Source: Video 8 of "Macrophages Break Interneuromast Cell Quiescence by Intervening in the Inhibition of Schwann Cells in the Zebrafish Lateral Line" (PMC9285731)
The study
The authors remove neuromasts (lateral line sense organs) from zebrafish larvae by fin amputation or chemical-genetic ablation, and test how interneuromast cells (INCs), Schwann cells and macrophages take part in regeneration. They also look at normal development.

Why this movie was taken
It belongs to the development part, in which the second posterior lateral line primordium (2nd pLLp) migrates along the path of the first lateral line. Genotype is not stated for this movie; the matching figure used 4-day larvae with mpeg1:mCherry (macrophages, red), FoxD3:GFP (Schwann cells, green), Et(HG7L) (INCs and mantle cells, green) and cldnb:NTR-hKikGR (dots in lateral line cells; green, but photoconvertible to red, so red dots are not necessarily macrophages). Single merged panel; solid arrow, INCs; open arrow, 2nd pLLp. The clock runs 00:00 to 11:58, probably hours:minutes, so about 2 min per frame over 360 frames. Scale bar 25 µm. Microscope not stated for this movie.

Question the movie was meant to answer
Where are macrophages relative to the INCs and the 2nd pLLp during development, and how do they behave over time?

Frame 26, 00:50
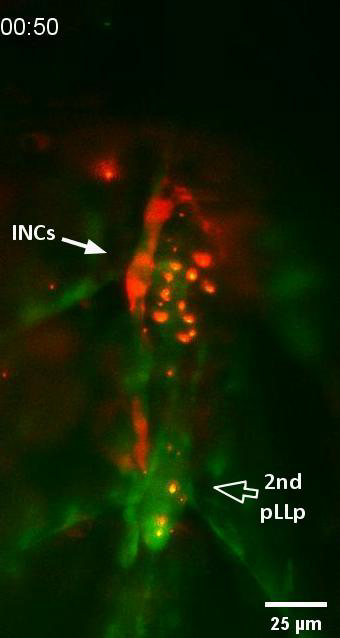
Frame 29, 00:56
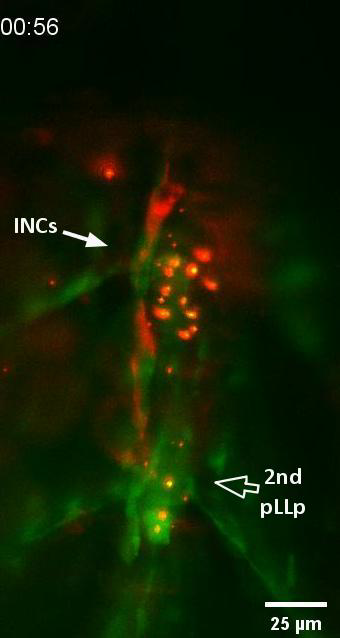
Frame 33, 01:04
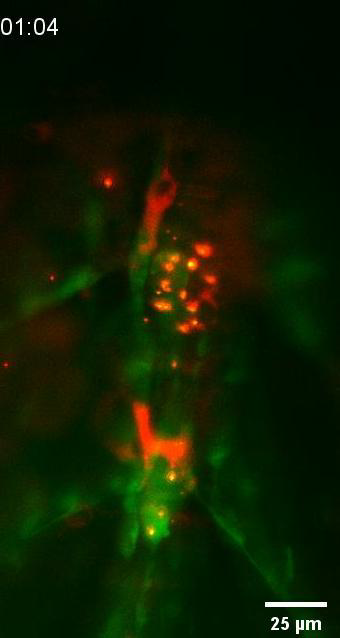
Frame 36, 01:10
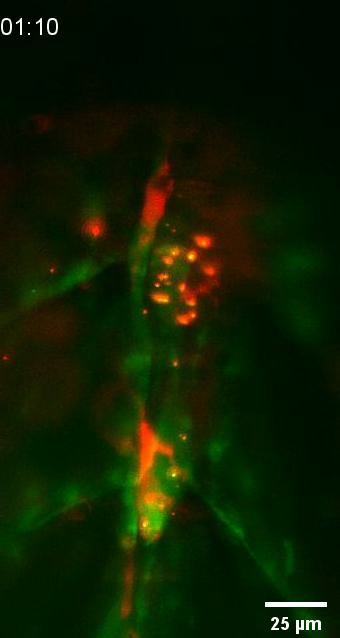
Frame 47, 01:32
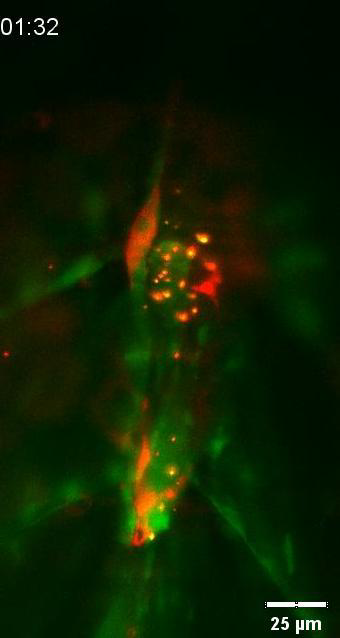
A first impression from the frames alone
Fast and slow cells seem to use different lanes. Seen: smooth, rod-like fast cells (for example 03:40, 07:10, 09:54, 11:36, 11:58) lie on the flank carrying the thick strand beside the INCs. Branched slow visitors are often on the opposite flank (02:44, 04:46, 06:24, 07:30, 09:34), although slow macrophages also use the strand. Inference: the strand flank may hold a confined channel (perineural, lymphatic or sub-epidermal) that permits rapid bidirectional transit, while the other flank is open tissue.

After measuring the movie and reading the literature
Immune cells speed along one lateral-line flank
In one fish larva, 19 of 20 fast runs by red-labelled, probably macrophage, cells followed one side of the developing lateral line, in both directions, although slow cells used that side too and a few brief movements occurred on the other.

Untestable here: whether nerve, glia, vessel or a channel causes the pattern. The movie is one merged projection of one larva, with no removal of any tissue and no second developmental movie.

What is seen is a strong flank bias in fast movement. After drift correction, a search of the whole field found 162 of 210 brief red events within 6 µm of the strand beside the interneuromast cells (INCs). Of large events, 117 of 138 lay on the strand and 15 on the right. Linking gave 19 of 20 runs on the strand, 10 down and 9 up, with median step 18.4 µm/min. Steps under about 8 µm/min were excluded by design, so this describes fast runs only. The bias held at four thresholds and away from most neuromast dots.

Several results go against a clean two-lane picture. Slow cells rest on the strand. Occupancy is sustained for 63% on the strand and 78% on the right, a modest gap. Thirteen of the 15 large right-flank events fall late, in frames 319-355. One crossing cell also made quick steps on the right. Rod length rises with speed, so part of the smooth shape may be blur. Shape by flank was not scored, and right-flank speeds were mostly estimated by eye from the kymograph.

I favour a guidance track or soft cleft along the INC/Schwann/nerve bundle, about 50%. A single-file tube is disfavoured by one event in which a fast cell passes a resting one. Two cell types, blur or detection bias, and a vessel remain open. The idea that the course itself sets speed rests on two apparent cells, of which one fits cleanly; I put it at 0.2.

The source paper already describes 'Flash' macrophages moving swiftly along INCs and under Schwann cells after injury, reaching about 18 µm/min (Fig 7C). It shows macrophages between INCs and Schwann cells (Fig 8) and around the second primordium (S7). Zebrafish macrophages also patrol axons in uninjected larvae (PMC5848073). What is left is fast two-way transit in the development movie and its concentration on one flank. Video 5 is only suggestive, Video 6 does not resolve flanks, and Video 7 is unsuitable.

Most useful next test: faster 3D imaging of several larvae with a glial and a vessel label, following single cells around the primordium, then repeating without Schwann cells.

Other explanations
1) Two cell types, the fast one following the strand, about 25%. For: fast and slow cells coexist there. Against: only 2 apparent crossing cells, with identity unproven, so it is not excluded. 2) Detection, projection or blur accounts for most of it, about 15%. For: length-speed correlation; a linker favouring motion along the axis; modest occupancy difference. Against: whole-field events do not depend on the linker and keep the bias at four thresholds. 3) Vessel or lymphatic, about 10%. Against: runs go both ways with stops; no vessel label to test it. Drift and duplicate frames do not explain it.

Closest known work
Nearest: PMC9285731 (source, opened): already reports fast unidirectional 'Flash' macrophages along INCs/Schwann cells after injury. Left as new: the same kind of fast transit, both ways, in the development movie, with 19 of 20 runs on one flank. PMC5848073 (opened by passages): macrophages patrol axons in uninjected zebrafish larvae and are flattened and elongated between axons; no comparison of flanks in those passages. PMC3780720 (opened by passages): leukocytes at the cut pLL nerve and patrolling near neuromasts; no fast lane. PMC7820375 (opened by passages): 1-2 macrophages near each neuromast; no strand transit in those passages. PMC4457030 (opened by passages): pLL nerve imaging; nothing on macrophage transit returned. PMC7237209 (opened by passages): larval T cells vary in speed. Abstract only: PMC8115330 (macrophage shape plasticity), PMC7688310 (primordium moves in a channel between skin and somites).

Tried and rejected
Exclusive lanes: rejected (slow cells on the strand; 1 run and 15 large events on the right). Single-file tube: disfavoured by 1 passing event. Drift, duplicate frames and one threshold choice: rejected as full explanations. Link 321 to 322 refused: a step of about 265 px is not safely one cell. The last step of the other crossing cell (337 to 338) is doubtful, because brightness and shape change sharply. Video 5 as a clean repeat: rejected, overlays. Smooth versus branched shape by flank: seen in single frames, not measured. No tool calls remained for further tests.

